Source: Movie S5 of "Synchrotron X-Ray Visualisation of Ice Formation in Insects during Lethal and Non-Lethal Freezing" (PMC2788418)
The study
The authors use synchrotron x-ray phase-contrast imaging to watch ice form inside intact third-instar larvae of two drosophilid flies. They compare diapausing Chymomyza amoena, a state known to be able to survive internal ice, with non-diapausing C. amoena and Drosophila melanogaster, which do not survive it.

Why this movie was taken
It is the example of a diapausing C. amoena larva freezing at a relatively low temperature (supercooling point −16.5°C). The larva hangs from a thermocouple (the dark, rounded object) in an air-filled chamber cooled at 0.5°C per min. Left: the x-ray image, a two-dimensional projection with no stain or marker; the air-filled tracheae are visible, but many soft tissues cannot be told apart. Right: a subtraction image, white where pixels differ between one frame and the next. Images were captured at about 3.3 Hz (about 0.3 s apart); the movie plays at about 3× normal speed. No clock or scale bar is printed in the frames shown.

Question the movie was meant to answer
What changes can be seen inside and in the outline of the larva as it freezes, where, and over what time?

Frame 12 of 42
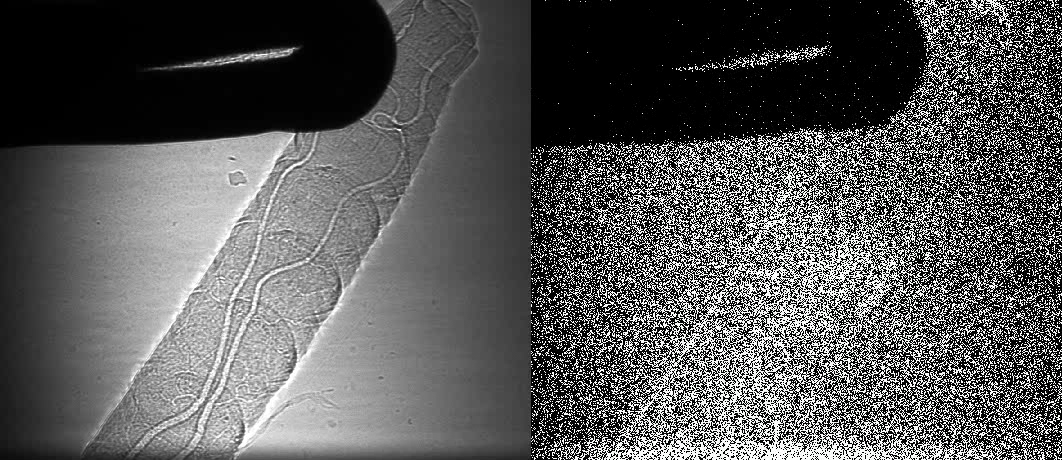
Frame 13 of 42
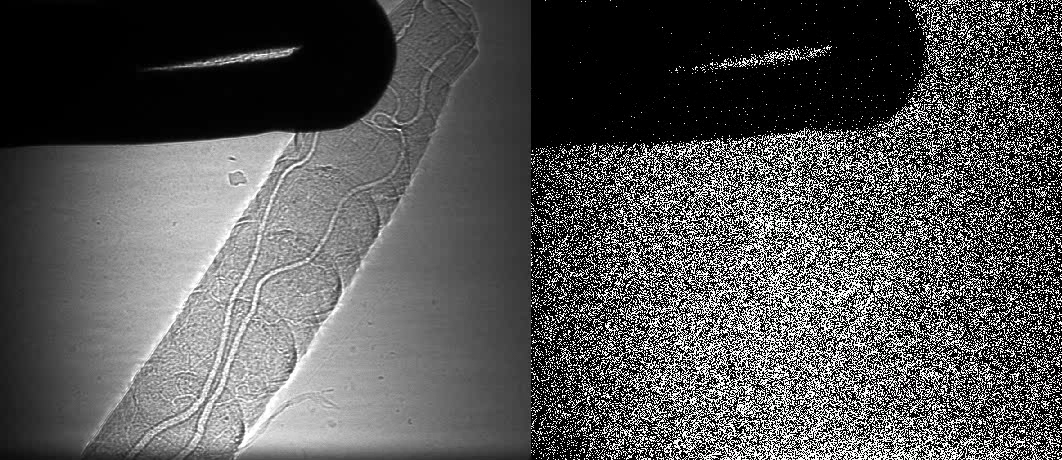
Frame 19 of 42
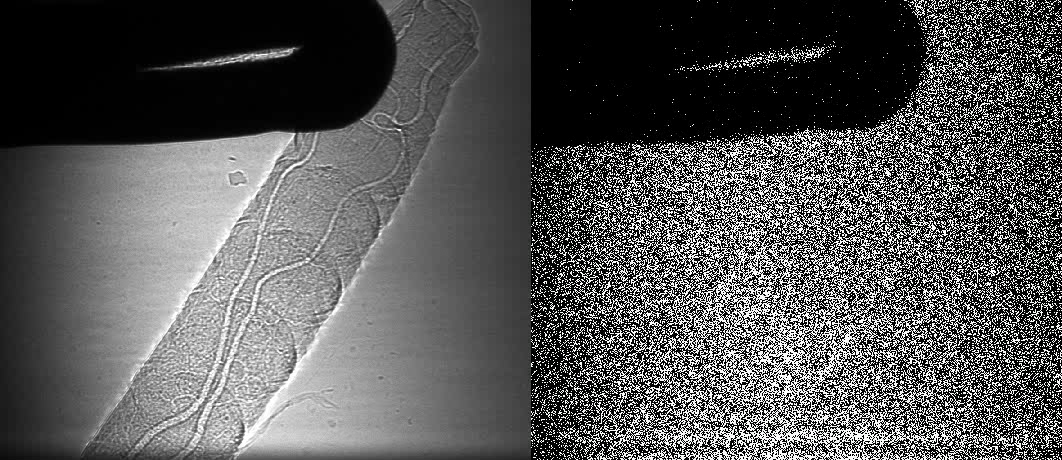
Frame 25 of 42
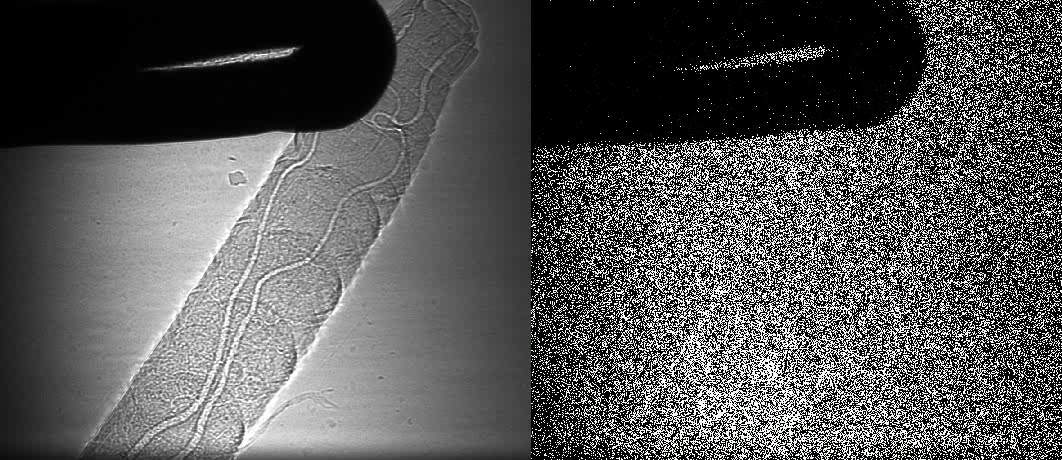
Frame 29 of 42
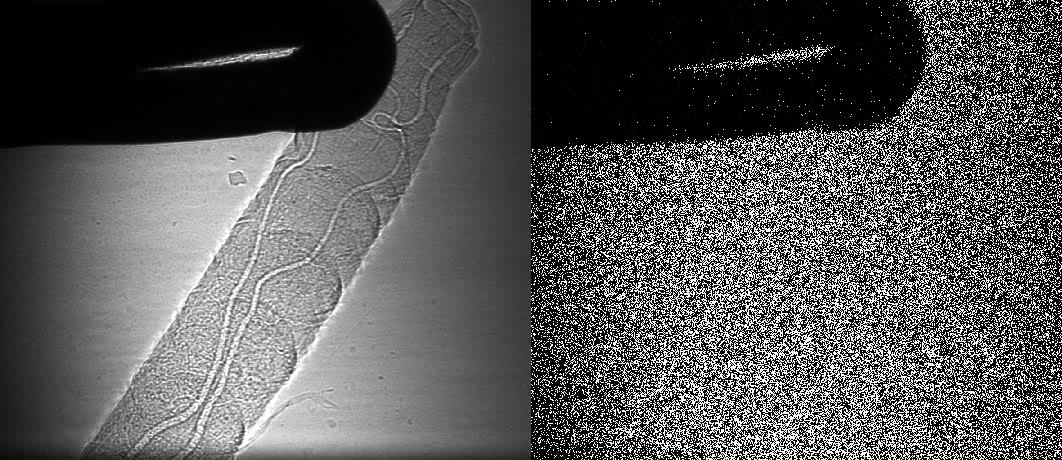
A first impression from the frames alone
The slow zone keeps an almost constant pace instead of slowing with distance from the thermocouple. Seen, roughly: the band covers similar distances over frames 13-19 and 19-25, a little over 0.2 body widths per second if frames are successive captures. Known: a front limited by conducting heat back through a growing frozen layer to one sink should slow as that layer thickens. Inference: heat loss to the air along the whole body, a pre-set temperature gradient, or a self-propagating process such as freezing passing from cell to cell may set the pace, so the simple heat-sink account in the notes may be incomplete. The band is broad and the speeds are uncertain.

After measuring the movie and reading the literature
Slow freezing boundary advances at near-constant pace
After a flash of ice crosses the supercooled fly larva, the remaining water finishes freezing along a boundary that moves away from the thermocouple without the strong slowing an ideal heat sink would give, in four of six larvae measured; imperfect contact plus heat loss to the air could explain this but was not tested.

No test here manipulates the cause, and one measure in the same movie does not confirm the constant pace: the right-panel edge in M5 is too noisy to choose between laws and leans towards slowing. What follows rests on texture timing in M5 and on edges or a ridge in three other larvae.

When this supercooled larva freezes, a flash of ice crosses the visible body within about two frames. Then, for about eight seconds, the tissue slowly turns granular. The slow phase is not quite a travelling band: the whole far body stays active and is switched off from the thermocouple outward.

Because the video has periodic whole-field resets, I registered the body and timed when each slice had covered half of its remaining change. Times rise almost straight with distance, from frame 8.1 at 65 px to 21.5 at 340 px. A line fits to 0.55 frame; a square-root law from the thermocouple misses by 3.2, or 1.2 with its start freed. The exponent is 1.01, where an ideal sink gives 2, but 0.86 at a later threshold. Local speed varies (25, 15, about 29 px/frame). Speed is about 0.23 mm/s, twice the reader's estimate.

Near-constant pace appears in 4 of 6 larvae by at least one measure. M6 and M7 edges move at 21-22 px/frame, similar in both halves, though M6 starts late and M7's texture t50 is a tie. In M4, at -4.2 C, a ridge moves at 3.5 px/frame with exponent 1.01, slowing by about a quarter. M2 and M3 show no usable ridge. In M7 activity recedes from the thermocouple both ways, which suggests a heat sink there.

The reader's inference that a perfect single sink is incomplete is supported; its proposed causes are not separated. In a heat model, a perfect sink gives an exponent near 1.9, and imperfect contact brings it to 1.06-1.28. Best fits need some air loss, at two to three times my estimate, and do not isolate contact from air. M6 and M7 move equally fast at different supercooling points, against a simple temperature rule. A pre-set gradient or cell-to-cell freezing is less likely but not excluded.

The paper reports durations and says front spread could not be accurately measured. Two-stage, heat-limited freezing from a cold contact is known in droplets, so this is a new case of a known kind. Changing thermocouple size, contact or chamber gas would test it.

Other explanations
1. Ideal conduction to one sink, nothing else (<5%). For: right order of time. Against: square root fits worse in M5 texture, M4 ridge, M6 and M7 edges; M5 edge and M7 t50 do not decide.
2. Air loss alone (about 7%). For: best fits want large side loss; M6 free tail settles early. Against: uniform side loss would end everywhere together; the boundary starts at the thermocouple, and goes both ways in M7.
3. Pre-set temperature gradient along the body (about 13%). For: could order completion; the thermocouple may simply be the coldest point. Against: slow 0.5 C/min cooling of a small larva (inference). Not testable here.
4. Self-propagating cell-to-cell freezing (about 7%). For: constant pace is its natural signature; compartment events lie near the M4 ridge. Against: two-way retreat from the thermocouple in M7, and no need for it in the heat model. Not excluded.
5. Codec/display artefact (<5% for the movement). For: t10 clusters at frame 16. Against: right panel, per Methods an ImageJ stack difference, shows the same order; three other movies repeat it.

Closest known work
Nearest: PMC12289212 (opened, passages): supercooled droplet on a cold plate; fast recalescence, then a slow front limited by heat transfer, with contact and convective Biot numbers. Same two stages and one-ended sink; differs in being water on a plate, and I saw no constant-speed test. What is left as new: the position-time measurement in insect larvae and its near-straight form.
PMC2788418 (opened): source; duration against SCP and size; no front law.
PMC6582157 (opened, passages): soap bubbles on a cold stage; Stefan balance along the frozen part, front halts in warm air. Same sink-limited logic; thin film, warm surroundings.
PMC6802181 (opened, passages): x-ray phase-contrast grape buds; freezing spreads inside-out over minutes; plant, no speed law.
PMC8300598, PMC10853539 (abstract openings only): droplets freezing in cold gas; no axial sink.
Seven searches found no insect position-time law; the tool covers titles and abstracts of open papers only.

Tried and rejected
Raw frame differences (codec resets). Un-registered texture timing: drift made t50 non-monotonic beyond s=240, where linear (18367) and square-root-with-offset (16853) residuals did not differ usefully. t10/t25 pulled to frame 16. Right-panel edge in M5: does not decide, leans to slowing. M6 texture t50: fits neither law; edge used instead, a choice made after seeing the texture fit. M7 texture t50: tie. Stefan plus side loss without contact: AICc 30, worse than linear; contact plus side loss AICc 15.5, no better than a straight line.

